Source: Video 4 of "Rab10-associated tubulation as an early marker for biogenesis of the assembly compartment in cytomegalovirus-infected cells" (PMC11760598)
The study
Cytomegalovirus reorganises the endosomes, Golgi and trans-Golgi network of the host cell into an assembly compartment. The authors study the small GTPase Rab10, a regulator of endosomal membranes, during the early phase of infection with murine cytomegalovirus (MCMV).

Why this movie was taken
Most of the paper's experiments use a virus lacking the m138 gene; this movie uses wild-type MCMV. NIH 3T3 mouse fibroblasts carry doxycycline-inducible wild-type EGFP-Rab10, induced 24 h before infection (MOI 10). There is no fluorescent marker of infection. Right: label-free holotomography (refractive index, grey). Centre: EGFP-Rab10 epifluorescence (green). Left: overlay, with fluorescence in yellow-green. The methods describe 2D maximal projections of 3D stacks. The printed clock runs from 06:00 to 18:00 h:min, apparently hours after infection; 145 frames, so about 5 min per frame. Scale bar 10 µm.

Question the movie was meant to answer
In cells infected with wild-type virus, where is EGFP-Rab10, and do its distribution, area or brightness change over the early phase of infection?

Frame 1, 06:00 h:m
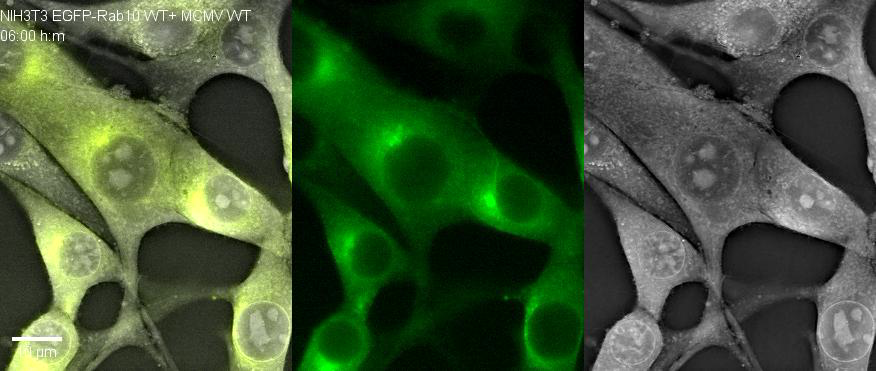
These mouse fibroblasts carry EGFP-tagged Rab10, a small GTPase that cycles between a soluble, GDP-bound pool held in the cytosol by GDI and a GTP-bound pool anchored in membranes by its lipid tail. In other cells, Rab10 works on recycling endosomes, tubular endosomal carriers, the trans-Golgi region and the ER. Cytomegalovirus gathers such membranes beside the nucleus into an assembly compartment, and the movie asks whether Rab10 is drawn into it between 6 and 18 h.

At 6 h, Rab10 is already polarised: in several cells it concentrates in a compact patch against one side of the nucleus, over a diffuse cytoplasmic haze that stops at the nuclear edge. The patch is where the Golgi and pericentriolar recycling endosomes normally sit, so it could be ordinary organisation or early viral remodelling; without an earlier frame or uninfected cells here, I cannot separate them. The haze is probably soluble Rab10 plus unresolved or out-of-focus membranes. Expression differs between neighbours, and one slender cell has almost none, so each cell is best compared with itself.

Refractive index shows spread, attached cells with intact round nuclei and dense nucleoli. No viral structure is evident, and infection of any single cell rests on the high dose.

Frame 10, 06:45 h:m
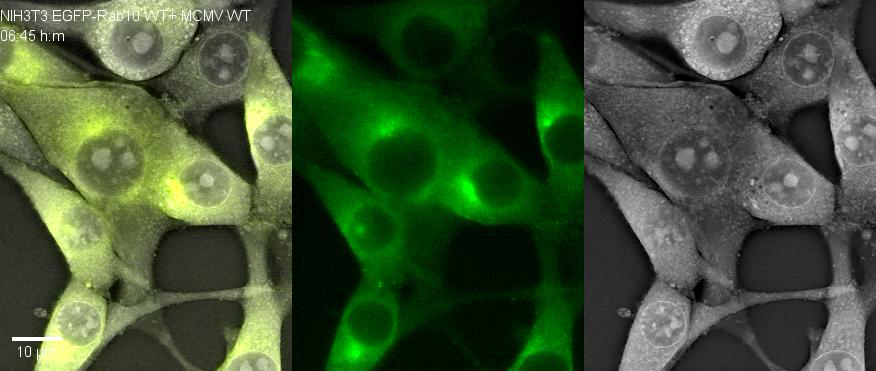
The fibroblasts keep crawling and reshaping while each holds its Rab10 membranes beside the nucleus, so Rab10 polarity survives cell movement. In the large central cell and its neighbour, the patch stays on the same side of the nucleus. The neighbour's patch keeps its size, but the large cell's patch weakens: its signal above the surrounding haze falls by roughly a quarter while its outline contracts. Loosening membranes or a small change in focus would both explain that. The persistent polarity suits membranes held near the centrosome by microtubules and dynein, although neither is labelled here. A fibroblast arriving from the side helps narrow the open space and carries a similar patch.

In the small spindle-shaped cell, a Rab10 focus that lay at the nuclear edge now overlaps the nuclear outline. Because this is a projection, the nucleus has probably shifted above or below the membranes; entry of Rab10 into the nucleus is unlikely.

The compact cell moving in at the top has weak EGFP-Rab10 despite its refractile cytoplasm, again suggesting uneven expression. Nothing yet separates viral remodelling from normal organisation.

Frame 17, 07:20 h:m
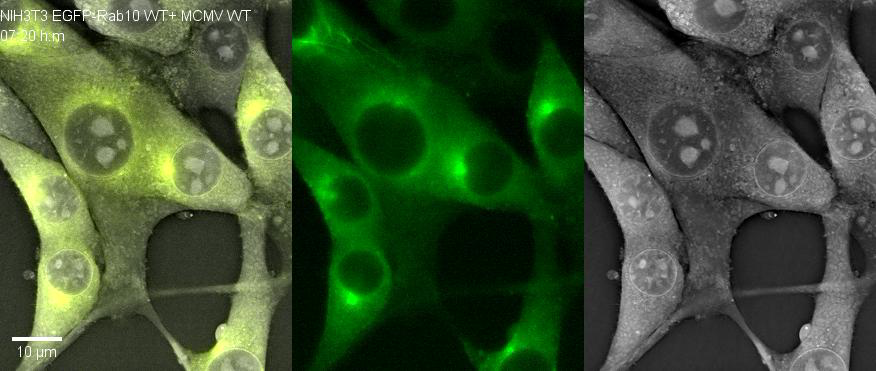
Rab10 membranes tighten beside the nucleus in several smaller fibroblasts, while the large fibroblast's patch fades to its weakest so far. In the large cell's neighbour, the elongated patch rounds into a compact focus, and the cell at the right and the lower of the two left-hand cells also end with tight foci. In the large cell the patch flattens into a thin, mottled cap on the nuclear margin, and its signal above the haze is only about half that at 06:00. Dynein-driven clustering of recycling or Golgi-derived membranes would fit the tight foci, and could be an early step toward the assembly compartment, but the large cell shows that such membranes also loosen. Nuclear edges look sharper too, so better focus may contribute to the tightening and cannot easily explain the fading.

The spindle cell's Rab10 focus returns to the nuclear margin, supporting overlap in projection rather than nuclear entry. At the upper left, thin Rab10-positive lines are now distinct; they may be tubular carriers or folded cell edges.

A thin, Rab10-poor sheet of cytoplasm spreads below the large cell and closes a small gap. The two left-hand cells draw together until their boundary is unclear, probably through overlap; fusion is not shown, and each nucleus keeps its own Rab10 patch.

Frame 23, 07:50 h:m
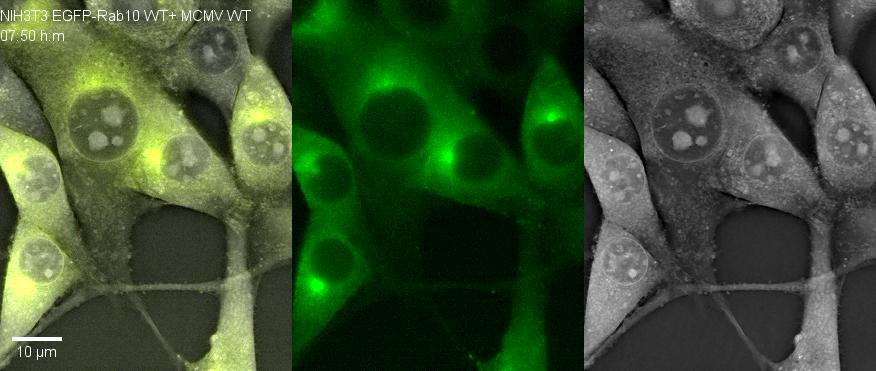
The large fibroblast now concentrates more Rab10 membrane at its nucleus: the broad, patchy cap becomes a brighter, better-defined patch on the same side. This extends the gathering seen earlier in its neighbours and fits inward transport and clustering of endosomal or Golgi-region membranes. It is a change within one cell, still too brief to attribute to the virus. The neighbour and the two left-hand cells keep their patches. In the right-hand cell, Rab10 briefly appears more spread around the nucleus, then ends as a tight focus above it, so compactness can fluctuate within minutes, partly through nuclear movement in projection.

The large cell's thin, Rab10-poor sheet now withdraws, exposing a continuous strand below it, while its slanting extension thins to a fibre. Local loss of adhesion and actomyosin contraction would explain this. A boundary seems to re-emerge between the left-hand cells, favouring overlap over fusion. The thin Rab10 lines at the upper left disappear, but their identity remains unresolved.

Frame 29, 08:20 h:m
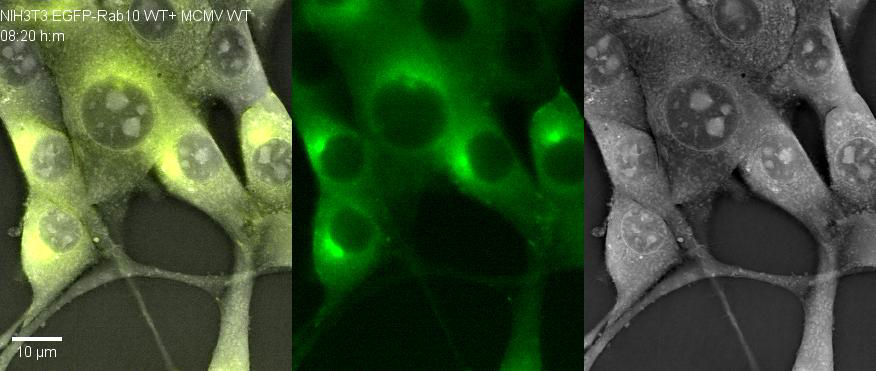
The large fibroblast spreads its Rab10 cluster without losing it: the compact patch broadens into an arc along the upper nuclear margin, with only a small spot still distinct. The brightest point dims slightly, yet the total Rab10 signal above the haze rises by about a fifth, so compactness and amount change separately. Loosened clustering around the centrosome and nuclear movement would explain the new shape, while the rise continues the gathering seen at 07:50.

The smaller cells keep strong juxtanuclear Rab10 while they contract and move. The neighbour pulls in its flat margin, and by 08:10 its patch extends along that edge before settling as an elongated crescent beside the nucleus. Its cytoplasm becomes more refractile there, so thickening may contribute to the brightness. The lower left-hand cell moves up and tapers into a tail, with its Rab10 crescent behind the nucleus, consistent with rear contraction. The boundary with its upper partner is now clear, further favouring two separate cells.

The large cell's Rab10-poor sheet retreats further, leaving a thin residual margin and widening the gap. Remodelling by the virus remains unproven.

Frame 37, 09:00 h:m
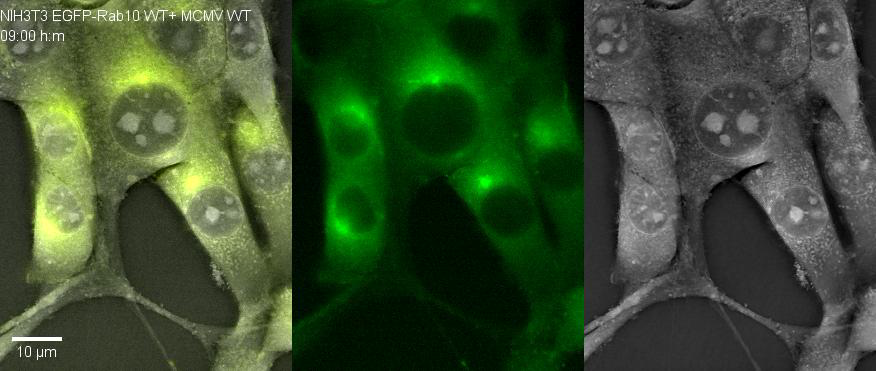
The neighbour's nucleus slides about 10 µm away from the large fibroblast, while its Rab10 patch barely shifts relative to the large cell. The patch therefore moves from the lower side of the nucleus to its upper, trailing side and tightens into a compact focus. Rab10 membranes thus seem anchored independently of the nuclear surface, probably at the centrosome, while actomyosin or microtubule motors move the nucleus. A cleft opens between the two cells by 08:55, so their contact is also giving way.

The large cell rebuilds a focus within its arc and keeps adding to it: the patch covers over half as much area again as at 08:20, while its cytoplasmic haze does not rise. Redistribution of Rab10 onto gathered membranes would fit better than simply more protein, although local thickening may contribute. The right-hand cell does the opposite: its tight focus becomes a dimmer, mottled patch by 09:00 as its cytoplasm becomes less refractile, so flattening and focus may contribute. The lower left-hand cell draws in its tapered tail and ends bluntly, consistent with rear retraction.

One cell is gathering Rab10 while others tighten or lose their patches, so there is still no shared trend attributable to the virus.

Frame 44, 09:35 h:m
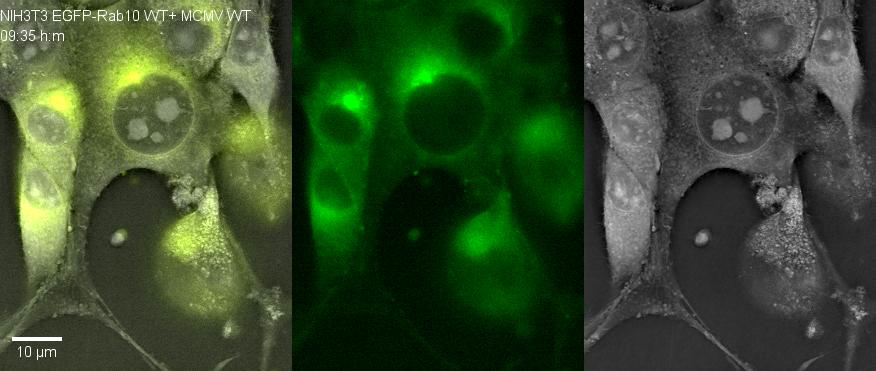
The neighbour loses its adhesions and rounds up. Its long lower end lets go, and between 09:10 and 09:20 it recoils into a rounded body tethered to the large fibroblast, with refractile granules crowded into the neck and a lumpy clump, probably blebs or retracted membrane, at the attachment from 09:30. Unbalanced actomyosin tension after detachment would explain the speed. Its nuclear outline fades, but mitosis, early death and viral cytopathic rounding remain open. Rab10 is still a focus with faint radial streaks at 09:20, as expected near a microtubule-organising centre, then becomes broad and hazy. The cell probably rises out of focus, so this is not evidence of Rab10 dispersal. The right-hand cell blurs similarly.

In the large fibroblast, the nucleoli turn by roughly 30°, and the Rab10 cluster shifts the same way around the nuclear margin while enlarging, suggesting coupling here, unlike the neighbour earlier. The upper left-hand cell condenses its crescent into a compact focus. Its lower partner tapers again. Rab10 thus stays juxtanuclear in the cells that remain attached.

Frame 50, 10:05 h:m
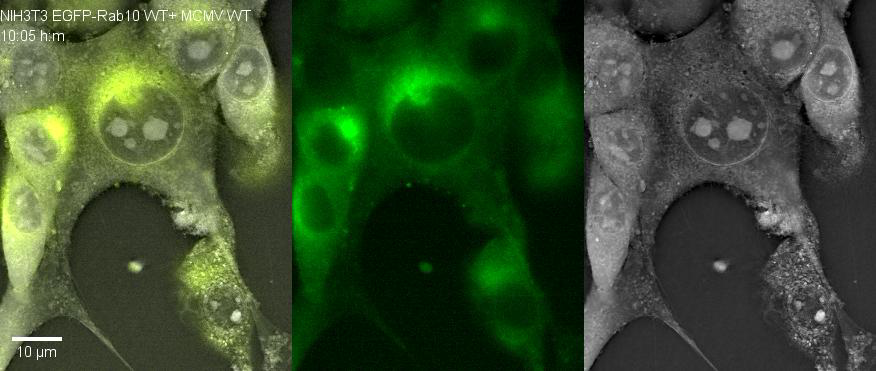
The large fibroblast spreads its growing Rab10 pool into a broad, mottled cap that bites into the upper nuclear outline by 10:05. The cap now covers about 90 µm², against roughly 70 µm² at 09:00, while the cell's cytoplasmic haze is no brighter, so continued expression alone is unlikely to explain it. The membranes may indent the nucleus or merely overlap it in projection. Meanwhile the nucleoli turn by roughly 30° the other way from before, mostly after 09:55, while the cap stays on the same side, which weakens the earlier suggestion of tight coupling.

The rounded neighbour drops back into focus but does not respread. Its nucleus appears as a Rab10-poor oval with nucleoli, one of them strikingly refractile, among coarse granules in a ragged cytoplasm. An intact interphase nucleus argues against mitosis as the cause of the rounding; the granular, shrunken look suggests stress or early death, which nothing here reports directly. Its Rab10 is still a hazy mass on the side of the nucleus facing the large fibroblast, so the earlier blurring was not lasting dispersal.

The upper left-hand cell keeps its focus; in its partner, Rab10 shifts from behind the nucleus to its outer flank. The right-hand cell remains a fading haze, probably out of focus.

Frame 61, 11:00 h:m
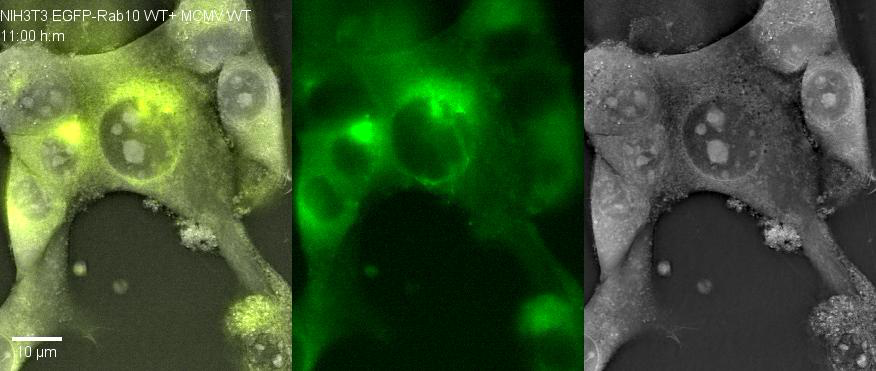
The large fibroblast turns its nucleus and carries its Rab10 membranes in the same direction. The nucleoli rotate clockwise by roughly 90°, while the cap moves from the upper left of the nucleus, over its top, to the upper right. The cap travels less far, suggesting a loose link. Dynein pulling on the nuclear envelope along microtubules is a plausible driver. The cap sends out its first clear tubule at 10:25-10:30, running some 10 µm along the nuclear margin, and by 11:00 it is patchier, with strands running down the right margin; these may be tubular carriers or membranes drawn around the nucleus.

The cap keeps enlarging, to about 110 µm², but cytoplasmic haze now rises too, by about a quarter. Recruitment to the gathered membranes, more EGFP-Rab10 and a thicker cell could all add to it from here on.

The neighbour draws together into a compact, granular body some 10 µm farther away, its Rab10 still on the side facing the large cell. A smooth, Rab10-poor process, bordered by a granular strip, lengthens between them. A Rab10-poor fibroblast slides in above the upper left-hand cell, whose focus stretches along that border, then compacts again.

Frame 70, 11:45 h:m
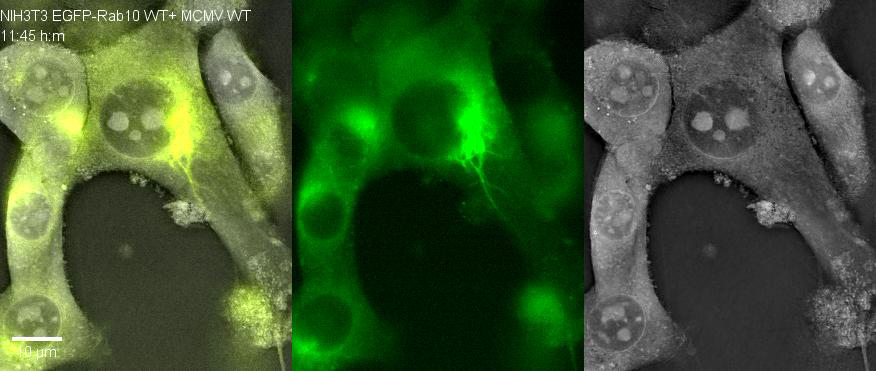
The large fibroblast gathers its Rab10 membranes and sends more tubules out of them. Its patchy cap condenses into a brighter focus at the upper right of the nucleus by 11:20 and slides to the right flank; fine tubules arch back over the nucleus at 11:25. By 11:40 thin, branching Rab10-positive tubules reach 10-20 µm toward the process leading to the neighbour; by 11:45 the cluster stretches along the nuclear margin, with thicker tubules at its lower end. In other cells, Rab10 recruits the kinesins KIF13A and KIF13B to recycling endosomes and so controls the length and number of their tubules (PMC9081326), so similar pulling along microtubules is likely. The cluster also grows by about a fifth over this interval while the haze holds steady, although better focus could add brightness and one cell cannot establish a viral cause.

The nucleoli meanwhile turn roughly 90° counterclockwise, mostly after 11:30, opposite to the cluster's movement. This weakens the idea of coupling: nucleus and membranes are probably moved by separate forces.

A gap opens as the large and right-hand cells part. The left-hand cells keep juxtanuclear Rab10, and another fibroblast moves in below them with modest Rab10 near its nucleus.

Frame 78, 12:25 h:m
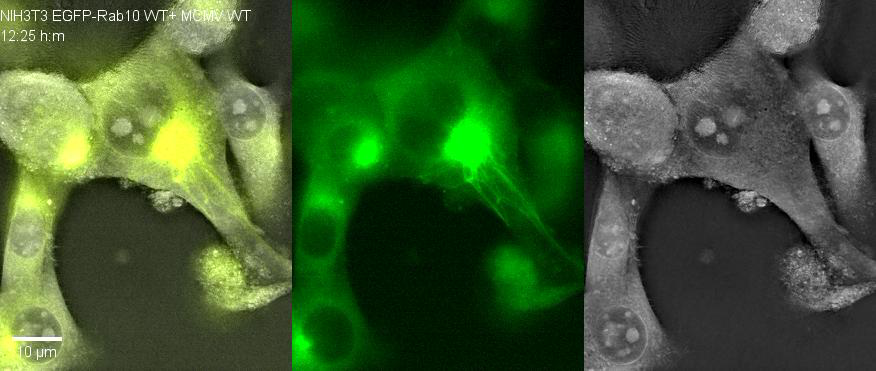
The large fibroblast pulls its Rab10 membranes into a compact juxtanuclear mass while still sending tubules out of it, suggesting inward clustering and outward extension along the same microtubule array. The cluster along the nuclear margin condenses by 12:00 into an aster-like focus with tubules pointing both ways and strands hugging the nucleus. The upper tubules later fade, while long, nearly parallel ones persist in the narrowing lower process. Dynein gathering and kinesin-driven pulling would fit. The pool's steady enlargement reaches about 150 µm² by 12:05 and then levels off. In infected mouse fibroblasts studied by fixed staining, such a large juxtanuclear Rab10 aggregate marks the forming assembly compartment and becomes common between 6 and 16 h (PMC7516400), so this is probably that structure, but the movie itself carries no viral marker. From now on the mass saturates the display, so its true brightness is hidden. The nucleoli rock roughly 30° and return while the mass stays on the same flank, again favouring separate forces.

A Rab10-poor fibroblast that has moved over the upper left-hand cell rounds up and its nuclear outline fades. The Rab10 focus there brightens, but it lies beside a smaller Rab10-poor oval, apart from the rounding cell's nucleus, so it belongs to the cell underneath. The lower partner narrows and parts from them. The neighbour stays a rounded granular body with no nucleus in view.

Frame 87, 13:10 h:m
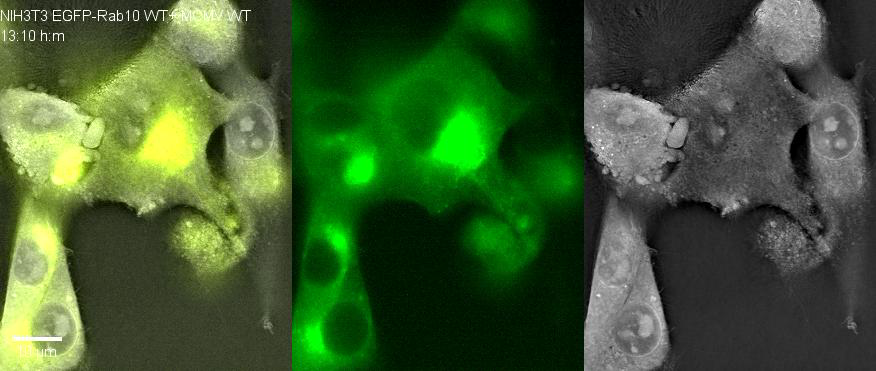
The large fibroblast pulls in its lower process while keeping most visible Rab10 membrane in its juxtanuclear mass. The process and the granular body's tail let go near 12:40, and by 12:50 they have recoiled at least 10 µm into a blunt, refractile end. The long Rab10 tubules fade as this happens, short ones reappear in the stump at 13:00, and few remain by 13:10. Loss of the stretched microtubule tracks would explain this, although focus also matters. The mass has now lasted over an hour at about 150 µm², so it is a stable pool; saturation hides its true intensity, and nothing here reports a viral cause. Cytoplasmic haze keeps rising as the cell contracts, so thickening or continued expression adds signal.

The rounded, Rab10-poor cell at the upper left blebs vigorously from about 12:50, becomes angular and opens a gap. Its nucleus shows a nucleolus and matches a Rab10-poor oval in its upper part, whereas the Rab10 focus lies lower, beside a second, smaller oval that probably marks the nucleus of the overlapped cell. Actomyosin contraction would explain the blebs; early death remains possible.

In the lower partner, the nucleus shifts about 5 µm downward and Rab10 tightens into a crescent along its upper flank.

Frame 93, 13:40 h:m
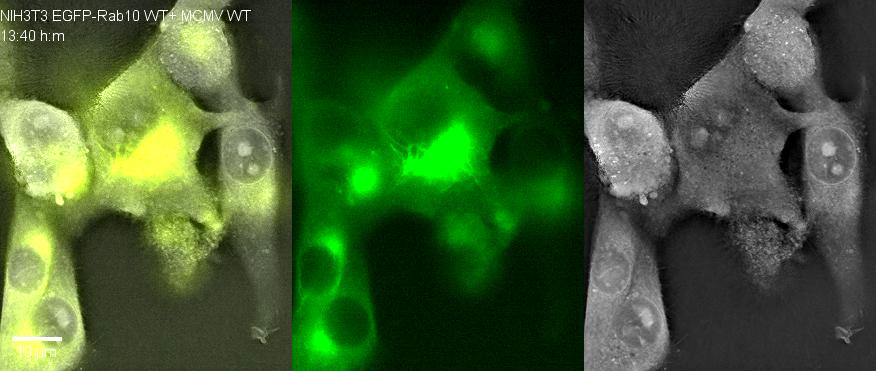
The large fibroblast keeps its bright juxtanuclear Rab10 mass but continually remodels its edge, with tubules extending and disappearing within about 5 minutes. They point up and sideways at 13:20, cross the nuclear outline at 13:25, and loop from the lower side at 13:35; by 13:40 the mass stretches beneath the nucleus, with a comb of short branches along its margin. Microtubule motors pulling tubules, followed by fission or retraction, would explain this turnover, though focus may hide some. Tubules form without the long process, so extension needs only local tracks. The mass has now lasted over 1.5 hours, a stable structure with a dynamic edge, but still without proof of viral cause.

The rounded, Rab10-poor cell at the upper left reabsorbs its largest blebs by about 13:20 and keeps forming smaller ones; its nucleus and nucleolus remain visible at 13:40, favouring reversible cortical contraction over completed death. The bright Rab10 focus stays low in this pair, in the cell it overlaps. In the lower partner, Rab10 extends from a crescent into a partial nuclear collar, probably membranes wrapping around or overlapping the nucleus.

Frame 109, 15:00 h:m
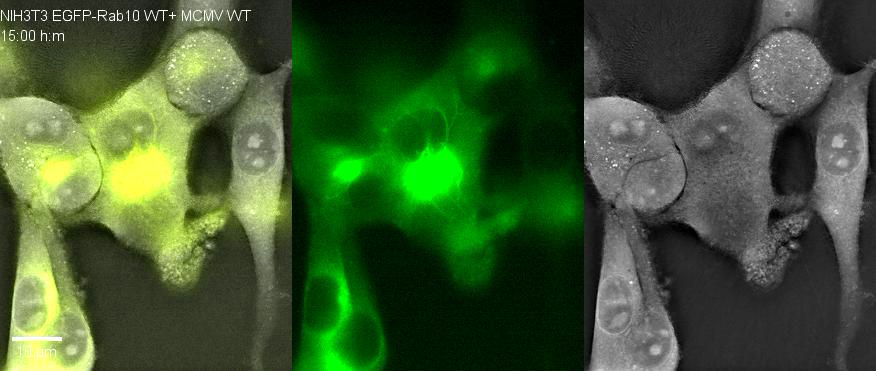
The large fibroblast has now held its bright juxtanuclear Rab10 mass for about three hours, a sustained cluster. The mass becomes rounder, about 12-14 µm across by 15:00, without clear growth, and saturation still hides any change in brightness. Its edge remains dynamic: it looks smooth at 13:55 and 14:20, sends out many tubules at 14:45, and keeps short spikes and strands curving around the nucleus at 15:00. Motor-driven tubulation from a centrosome-held membrane pool fits; early assembly-compartment formation is likely from other work but unproven here.

The rounded, Rab10-poor cell at the upper left stops blebbing by about 14:20, supporting reversible contraction. From about 14:30 a curved boundary separates it from a rounded lower body with its own nucleus and nucleolus. This is the overlapped Rab10-bearing cell coming into view; I saw no mitosis to explain a division.

Below them, the tapering cell shifts Rab10 from a collar to one nuclear flank. The top cell rounds up, while the right-hand cell loses its upper bridge and narrows into a spindle, consistent with adhesion loss and contraction. The granular body left by the neighbour collapses into ragged lumps on the large cell's lower edge by 14:50, so that cell has not recovered; death is the likely reading, its cause unknown.

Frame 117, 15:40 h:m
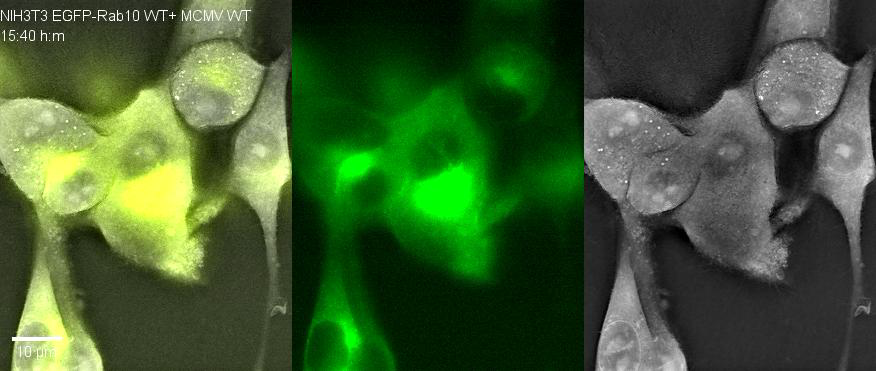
The large fibroblast keeps its Rab10 mass beneath the nucleus, still about 12 µm across, so the pool persists without clear enlargement. Its edge keeps turning over: tubules radiate at 15:05, a thick strand runs up the nuclear flank at 15:15-15:20, tubules point toward the cell's lower tip at 15:25, and few remain by 15:40. The mass becomes roughly triangular as the cell narrows and clefts open beside its upper neighbours, so contraction may be deforming a soft membrane cluster. Saturation and the nucleus fading from focus rule out reading recruitment from brightness.

The rounded top cell reveals an intact nucleus with a nucleolus from 15:25, arguing against mitosis; its hazy Rab10 lies on the opposite side of the cell.

In the left-hand pair, the Rab10 focus shifts with the lower body and caps its nucleus, suggesting it belongs there. Below, the tapering cells' nuclei move about 9 µm away, and Rab10 tightens into a spot between them.

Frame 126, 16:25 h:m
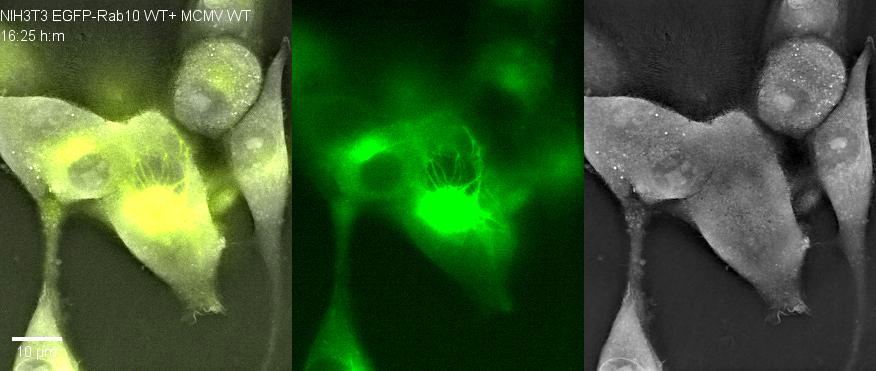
The large fibroblast keeps its Rab10 mass, still about 12 µm wide, while sending a sustained fan of tubules from it across the nuclear outline. Only short projections show at 15:50. By 15:55 branching tubules reach about 10 µm, and between then and 16:25 they change number and pattern without vanishing. Long-lived microtubule tracks with continuing motor-driven extension would explain this, with the tubules probably running over or under the nucleus rather than through it. Another tubule curves into the lower cytoplasm at 16:10. Sharper focus may make them more visible, and their viral dependence is untested.

The cell's lower tip advances roughly 8 µm as its upper edge draws down. The mass lies between nucleus and tip, as expected for a front-facing centrosome, and its triangular shape becomes more compact.

In the left-hand pair, Rab10 still caps the lower body's nucleus while the cell boundary fades, probably through flattening or overlap. Below, the tapering cells move farther away, stretching their connection into a thin strand.

